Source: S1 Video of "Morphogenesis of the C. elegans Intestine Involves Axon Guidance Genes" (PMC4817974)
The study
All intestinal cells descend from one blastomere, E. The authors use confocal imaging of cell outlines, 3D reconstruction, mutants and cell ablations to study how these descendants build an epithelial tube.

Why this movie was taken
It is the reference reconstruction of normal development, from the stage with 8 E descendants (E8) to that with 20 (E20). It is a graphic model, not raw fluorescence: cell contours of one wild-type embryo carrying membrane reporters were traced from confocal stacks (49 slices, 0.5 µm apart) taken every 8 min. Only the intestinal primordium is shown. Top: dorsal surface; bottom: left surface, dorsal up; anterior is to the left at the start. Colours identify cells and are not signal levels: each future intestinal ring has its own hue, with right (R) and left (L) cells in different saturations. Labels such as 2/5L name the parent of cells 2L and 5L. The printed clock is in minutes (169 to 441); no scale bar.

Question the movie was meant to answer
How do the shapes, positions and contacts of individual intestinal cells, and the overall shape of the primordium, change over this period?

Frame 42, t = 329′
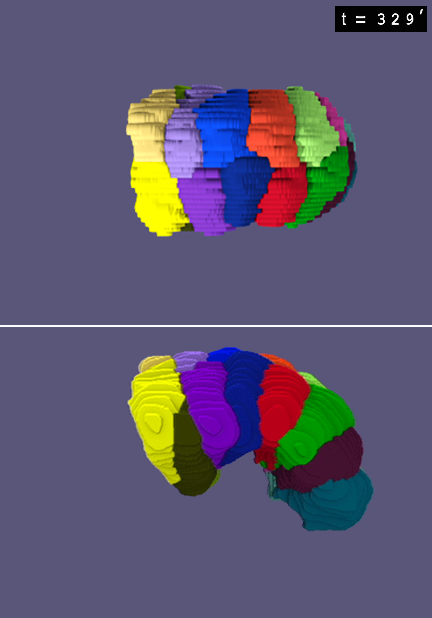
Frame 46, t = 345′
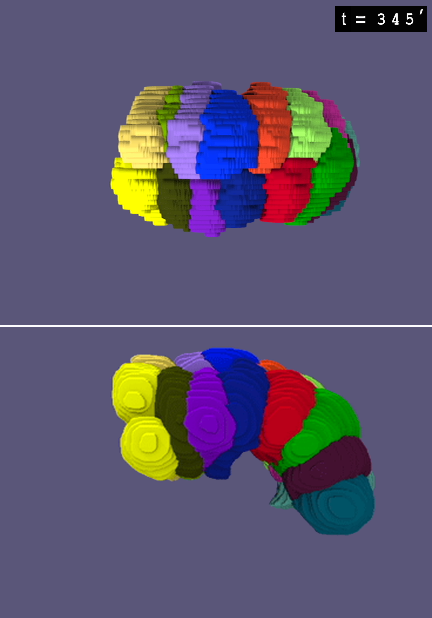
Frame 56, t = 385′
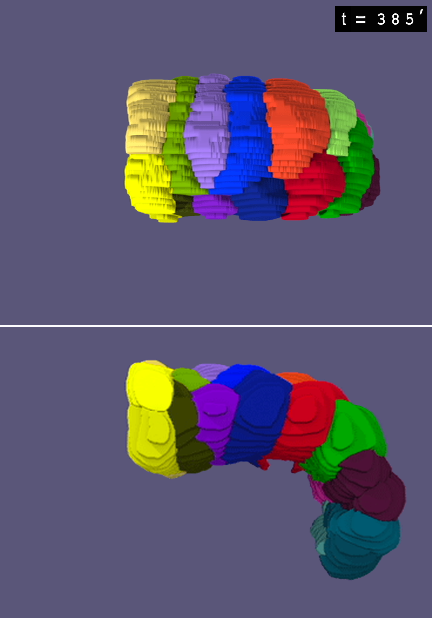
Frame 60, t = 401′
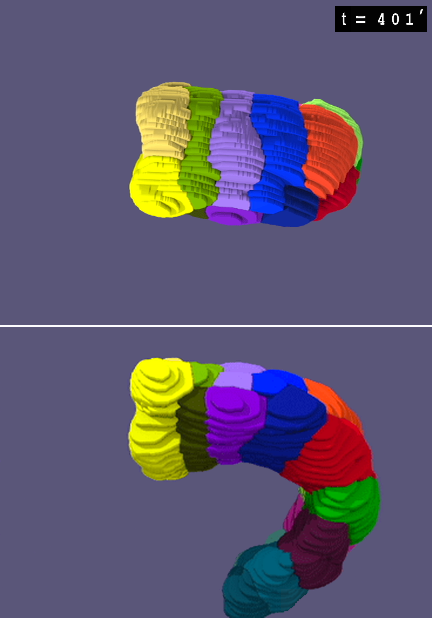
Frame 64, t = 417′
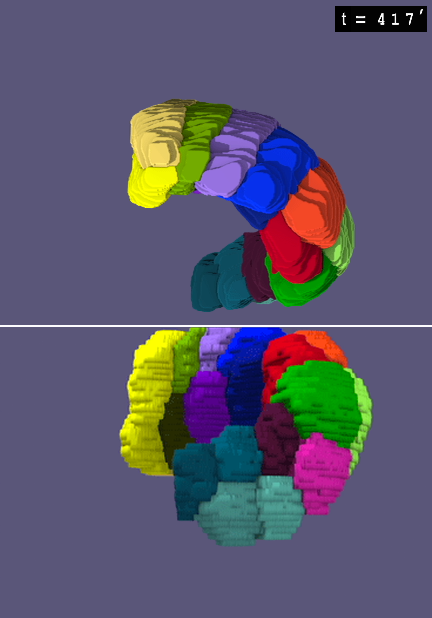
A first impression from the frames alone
5L keeps ragged ventral processes facing the concavity for nearly an hour, then loses them. Seen: 5L has a ragged or spiked ventral tip at 329', again at most samples from 337' to 369', and two clear spikes at 385'; by 393' its ventral edge is smooth. Individual spikes change, but the site recurs, so my earlier wording of 'another transient shape' undersold it. Most other left flank cells are smooth at these times. Established: the primordial germ cells lie against the mid-gut and send lobes into endodermal cells. Inference: the processes may mark where 5L grips or is indented by a germ cell or another ventral neighbour, and their loss may reflect a change in that contact or tension released as the gut straightens.

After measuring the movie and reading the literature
Gut cell's ragged edge borders germ cell pocket
In a traced 3D model of one worm embryo's gut, the underside of gut cell 5L shows short tongues or prongs at 6 of 9 time points beside the space where germ-cell precursors lie; they may outline the pocket in which that cell partly engulfs a germ cell, which the authors already describe, but no prong was seen touching one and other gut cells are just as ragged.

No test here shows a 5L process touching a germ cell: the model contains only gut, and raw stacks, retracing and germ-cell ablation with this edge in view were not available. What follows is position and analogy.

The gut primordium arches over a ventral hollow, and cell 5L lies above it. In one reconstructed embryo, sampled at nine time points from 329' to 393', 5L has a visible process at six: a ragged tongue (329'), hook (337'), nub (361'), boot (369'), two prongs (385') and a thin tail (393'). It has none at 345' or 377', and 353' is ambiguous. Contour relief confirms three of nine (337', 369', 385'). A second test flags six of nine, but not the same six, and remains positive at 401'; the first silhouette filter found none. So the processes recur but are neither continuous nor cleanly lost by 393'. Nor are they special to 5L: the same test flags 4L at nine of nine and 1L at seven of nine samples.

The authors label germ cells in this hollow on the same model, and raw left-side images put one directly under 5L at 273-305', where no prongs are evident. During the window itself, raw evidence comes from the right-hand partner, 5R. In two of two embryos a round body is sunk into its ventral side: at 337-369' with germ-cell-like membrane colour, and in S4 at five of five samples from 369' to 401', after a plain edge at 361'. S4 shows no prongs. The text says int5 cells partly engulf the germ cells, and a later paper describes germ-cell lobes cannibalized by endoderm.

The most economical reading is that 5L's processes are the rim of its germ-cell pocket, roughened by hand tracing. I hold the contact itself at about 0.9, but the rim reading at only 0.5. Tracing jitter as main cause gets about 0.3, since the processes are about 1-1.7 µm, contours were drawn by hand on 0.5 µm slices, and neighbours are as ragged. Tension release has no support: the arch looks more bent as the processes go.

The biology is therefore already in print. What remains new is a set of prong shapes on one cell of one traced embryo, possibly artefact. That the 385' prongs are closing arms is not excluded but unlikely (0.08). Ten of the paper's figures, including Figs 5 and 8, were not opened. Raw images of the reference embryo at 377-393' would decide. Low interest.

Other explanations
1) Tracing error or slice-to-slice jitter as main cause (about 0.3). For: contours hand-drawn in TrakEM2 on 0.5 µm steps; processes of 1-1.7 µm that change at each sample; 4L flagged 9 of 9 and 1L 7 of 9; no prongs in raw images. Against: distinct in-plane shapes such as the boot and paired prongs.
2) Pieces of 5L squeezed over or between neighbours, or basal protrusions as in ring rotation (about 0.15). For: the 329' tongue and 393' tail lie along 6L; Fig 2D plots some late 5R rotation. Against: the text says int5 cells do not rotate; the 369' boot and 385' prongs point into the concavity.
3) Another ventral neighbour, e.g. neurons (about 0.05). In Fig 7A neurons face int2-4, with G at int5.
4) Tension released as the gut straightens: not measured, and the arch looks more curved, not less, from 385' to 409'.

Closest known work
PMC4817974 (source, opened in passages): same cells and period, int5 partial engulfment of germ cells stated and shown. PMC9536838 (Schwartz et al. 2022; nearest other paper, opened in passages): germ cells form lobes that adjacent endodermal cells cannibalize and digest; it studies mitochondrial content, not the endodermal edge, and credits Abdu et al. 2016, which my search did not find and I did not open. Left as new: only the short-lived prong shapes on 5L in one reconstruction, which may be tracing. PMC8339912: search hit only, not opened.

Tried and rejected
Silhouette spike filter: found no 5L spike at any sample, and gave edge pieces wrong cell labels from blurred hues; replaced by per-cell masks and contour relief. These two and the eye disagree at several samples: a check misses the 369' boot, a check under-reads it and cannot see processes lying over other cells. First S4 crop missed 5R; recentred in a check. Rejected: other left cells are smooth; loss complete by 393' (tail; a check still positive at 401'); straightening as cause. Searches 18, 19, 24, 25, 29, 30, 36 found nothing on endodermal prongs.

